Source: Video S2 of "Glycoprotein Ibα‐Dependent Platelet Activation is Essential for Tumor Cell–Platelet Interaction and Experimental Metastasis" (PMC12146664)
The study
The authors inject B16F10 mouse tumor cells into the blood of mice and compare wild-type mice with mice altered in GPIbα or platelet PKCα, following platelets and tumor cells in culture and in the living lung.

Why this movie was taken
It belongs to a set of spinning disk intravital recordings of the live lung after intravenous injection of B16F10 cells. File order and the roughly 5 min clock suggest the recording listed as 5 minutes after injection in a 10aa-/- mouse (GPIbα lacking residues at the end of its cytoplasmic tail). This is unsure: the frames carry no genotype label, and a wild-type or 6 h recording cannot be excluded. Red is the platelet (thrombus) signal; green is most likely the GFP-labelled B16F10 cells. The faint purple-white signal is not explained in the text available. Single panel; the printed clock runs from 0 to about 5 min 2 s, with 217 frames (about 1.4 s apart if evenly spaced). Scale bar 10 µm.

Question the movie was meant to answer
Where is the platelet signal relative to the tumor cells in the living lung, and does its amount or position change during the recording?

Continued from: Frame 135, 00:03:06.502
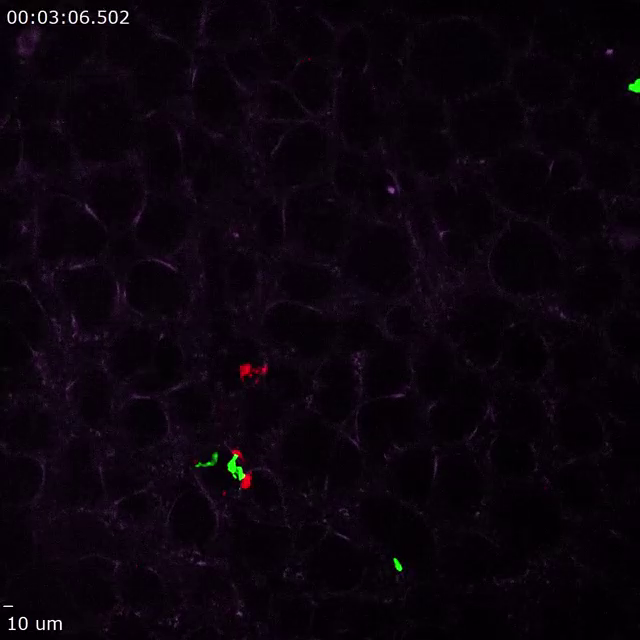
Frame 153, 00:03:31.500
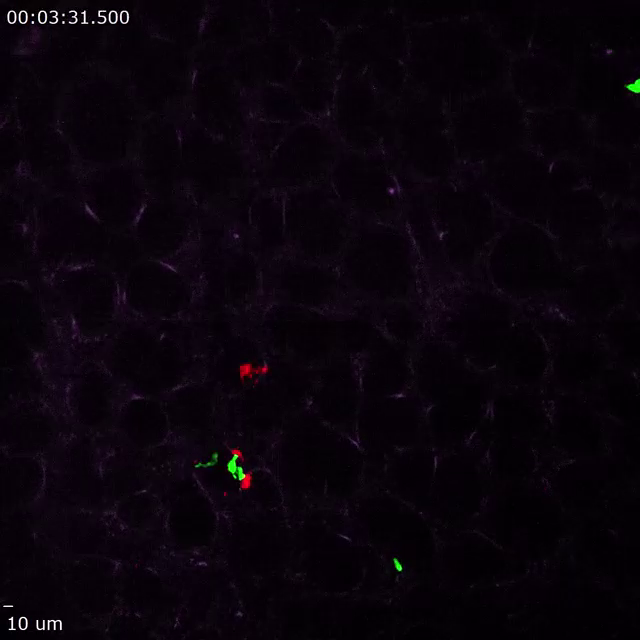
The platelets remain held at both ends of the tumor cell for another 25 s, with no clear net recruitment, release or spread along its sides. When the tissue returns to a similar phase (3:06.5, 3:14.9 and now), both end patches keep nearly the same area. The isolated platelet speck looks slightly smaller but has moved only 1–2 µm, so it is probably still held.

The neighbouring tumor cell is dim now, yet it had full GFP signal and its thin process at 3:19.1 and 3:23.3. If the GFP is free in the cytosol, a ruptured cell would lose it for good, so this cell probably still has an intact membrane despite being squeezed and having almost no visible platelet cover. Over these few minutes, then, an extensive platelet coat does not seem necessary for arrest or integrity; later survival cannot be judged here.

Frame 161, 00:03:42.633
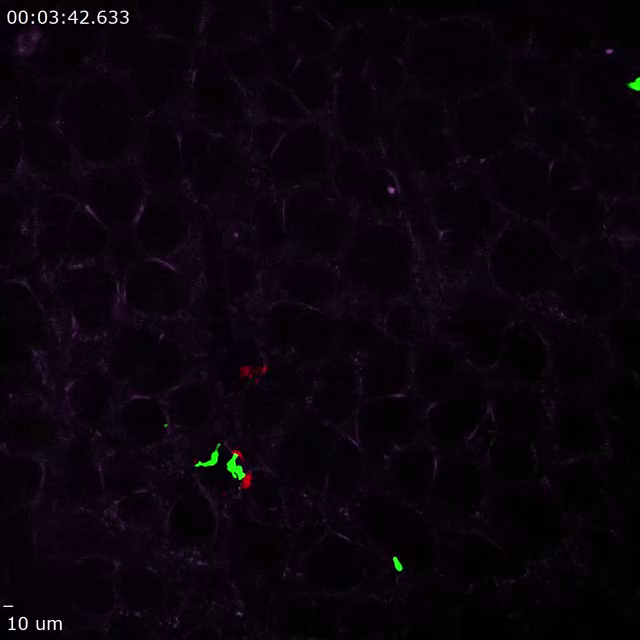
The platelets remain held at both ends of the tumor cell for another 11 s, with no net recruitment, release or spread. The neighbouring tumor cell regains full GFP signal and its thin process within 1.4 s, dims once more, then is bright at each later time sampled. This supports my reading that it keeps its cytosol and is intact.

While that cell stays bright, the distant platelets go from dim to strong and back to dim, and the lower end patch looks slightly narrower when they are dim. Deposits about 100 µm apart weakening together again fits tissue motion sampled separately by each channel, not platelet loss.

The GFP-positive speck has now returned to the same alveolar wall for over 2.5 min. In other lung imaging, fragments shed by arrested tumor cells can drift along capillaries or be taken up by moving phagocytes. This speck does neither visibly, so it is probably a lodged fragment or the tip of a cell lying deeper.

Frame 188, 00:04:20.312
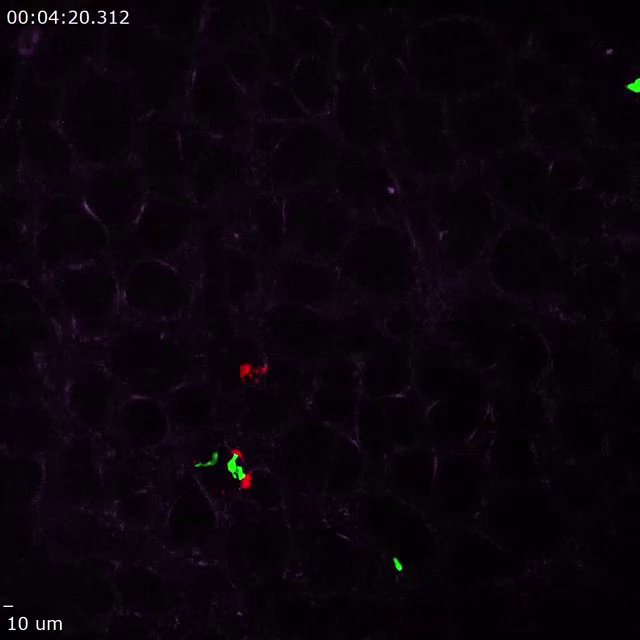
The platelets stay held at both ends of the tumor cell for another 38 s, so this contact has now lasted over four minutes without clear net growth or loss. At matching phases of tissue motion (3:55.2 and now), both end patches look nearly the same. A few faint platelet specks just beyond the upper patch are too slight to count as recruitment or shedding.

The place of these patches may reflect how the cell is lodged. A tumor cell filling a capillary presses its sides against the endothelium, so probably only its ends meet blood and can gather platelets. That would explain why platelets do not spread along the sides, but not why the similarly squeezed neighbour has almost none. Local flow, or how strongly each cell triggers thrombin, might differ; the frames show neither.

The neighbour regains full GFP signal and its thin process at 4:02.3 and 4:13.3, so its present dimness is again tissue motion, and it remains arrested and apparently intact.

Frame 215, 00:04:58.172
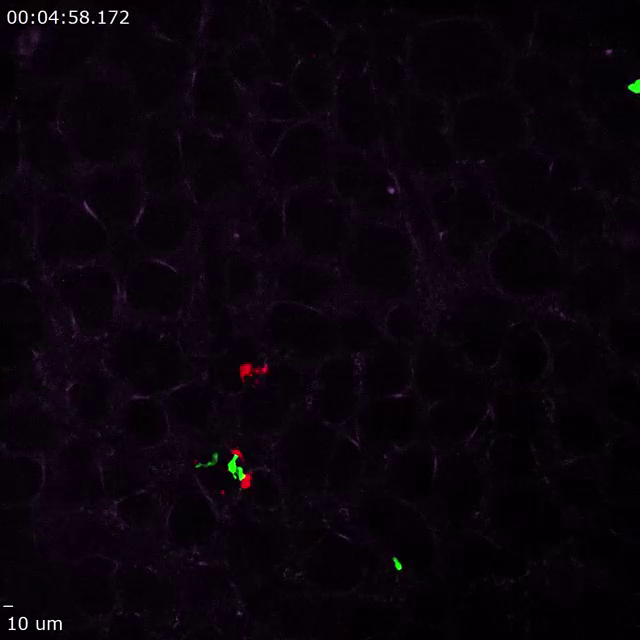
The platelets stay held at both ends of the tumor cell for another 38 s, so this contact has lasted almost five minutes without clear net growth, loss or spread. The end patches nearly match at similar phases (4:20, 4:52 and now), and the faint specks beyond the upper patch have not built up, so they were not the start of growth. Platelets stacking up in depth could still go unseen in one plane.

The neighbouring tumor cell is bright with its thin process at 4:33 and 4:38, when the distant platelets and isolated platelet speck are weak. Both platelet deposits are stronger again as it dims by 4:52, consistent with tissue motion. In these bright phases the process is a continuous strand with nearly three times the GFP signal it had in the first minute, although its tip has not advanced and the cell body is no smaller. Cytoplasm may be filling a strand already lodged in a narrow branch, but the alveolar walls have also changed gradually, so slow focal drift is at least as likely.

In other mouse studies, platelets beside arrested tumor cells release TGFβ and granulocyte-attracting chemokines. A contact this lasting could expose this cell to such signals, but neither release nor any effect of the GPIbα tail is visible here.

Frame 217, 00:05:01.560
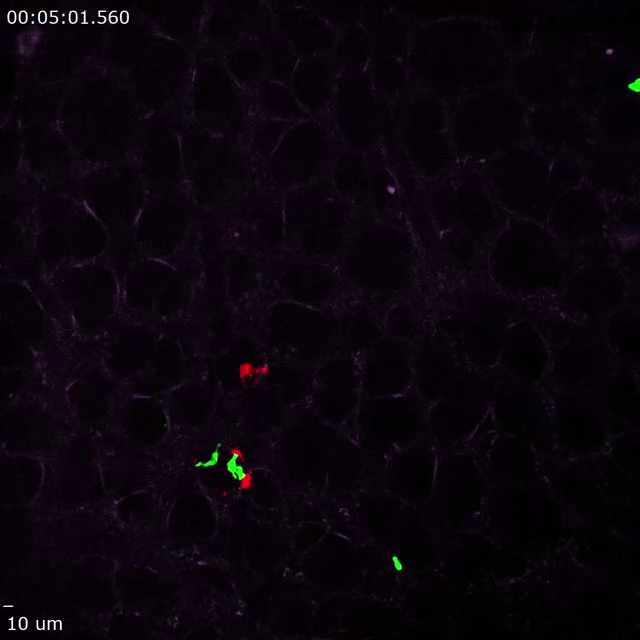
The platelets end the recording as they began it, held at the two ends of the same tumor cell, a contact now just over five minutes old with no clear net growth, loss or spread. Over these last 3.4 s the neighbouring tumor cell regains full GFP signal, its thin process and the nearby GFP-positive speck within 1.4 s and then keeps them, so it still appears intact and arrested. The distant platelets stay strong throughout, confirming that they need not weaken when that cell brightens. The isolated platelet speck shifts only 2–3 µm, within its usual tissue motion.

In this plane, then, platelets sit beside one tumor cell, as no more than a tiny persistent speck at the outer tip of its neighbour, and at one distant site without a visible tumor cell. Most recruitment probably came before recording, followed by firm adhesion or trapping in poorly perfused capillaries. Whether the GPIbα tail limits this deposit needs a matched wild-type recording and measurements through depth.

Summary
Alveolar capillaries filter tumor cells from blood, and platelets can adhere to the arrested cells or be trapped beside them. At 0:00 several presumed B16F10 cells already lie moulded into the alveolar walls, one with a platelet patch at each end. Those patches keep nearly the same size and place to 5:01 when similar phases of breathing are compared, so the platelets are held, with little net recruitment or loss. The tumor cells stay arrested throughout. The neighbouring tumor cell fades and returns with tissue motion and has only a tiny, persistent platelet speck at its outer tip.

The distant platelet patch swings about threefold with breathing, and 0:00 and 1:08 happened to be dim phases. It was already about as strong at 0:14 as at 3:06. Its brightest phases rise only about 20% by the end. Over the same minutes the neighbour's thin process gains nearly threefold GFP signal in bright phases without its tip advancing. The alveolar wall pattern also changes steadily, so slow focal drift could explain both; slight platelet accumulation and cytoplasm filling the process cannot be excluded.

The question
The movie answers the question partly. Platelets sit at both ends of one tumor cell, as a speck beside its neighbour, and about 100 µm away without a visible tumor cell (0:00, 5:01). The end patches show no clear change in position or amount over five minutes. The distant patch keeps its place, with at most a modest late rise. Growth would have been noticed: in another, unlabelled movie of this set, the area of platelet signal rises about ninefold between about 1:57 and 7:13 on its clock. One plane in a moving lung cannot measure platelet volume or prove contact. With no genotype labels, neither movie can show what the GPIbα tail does. In sepsis, mice lacking this tail end formed fewer platelet aggregates (PMC11546206).

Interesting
1. Platelets mark only the ends of the tumor cell. Its sides may be pressed against endothelium, leaving only the ends open to blood. The pattern in this plane is clear; the cause is a guess. Test with depth stacks, labelled endothelium and a plasma tracer to show flow.

2. A platelet deposit persists without a visible tumor cell. It could mark an unseen cell or fragment, a departed cell, or injury unrelated to tumor. Its presence is certain, its cause is not. Test with deeper stacks, imaging from before injection, tumor-free controls, and fibrin and von Willebrand factor staining.

3. Neighbouring arrested tumor cells differ greatly in platelet cover. Local flow or each cell's ability to trigger thrombin might explain this. I am fairly sure of the difference in this plane, unsure why. Test by scoring many cells in depth with a thrombin sensor, tissue factor staining and flow mapping, then tracking survival.

4. The neighbour's thin process brightens while its tip stays put. The rise is measured; whether cytoplasm flows in or focus drifts is open. Test with fast depth stacks gated to breathing and a membrane label.

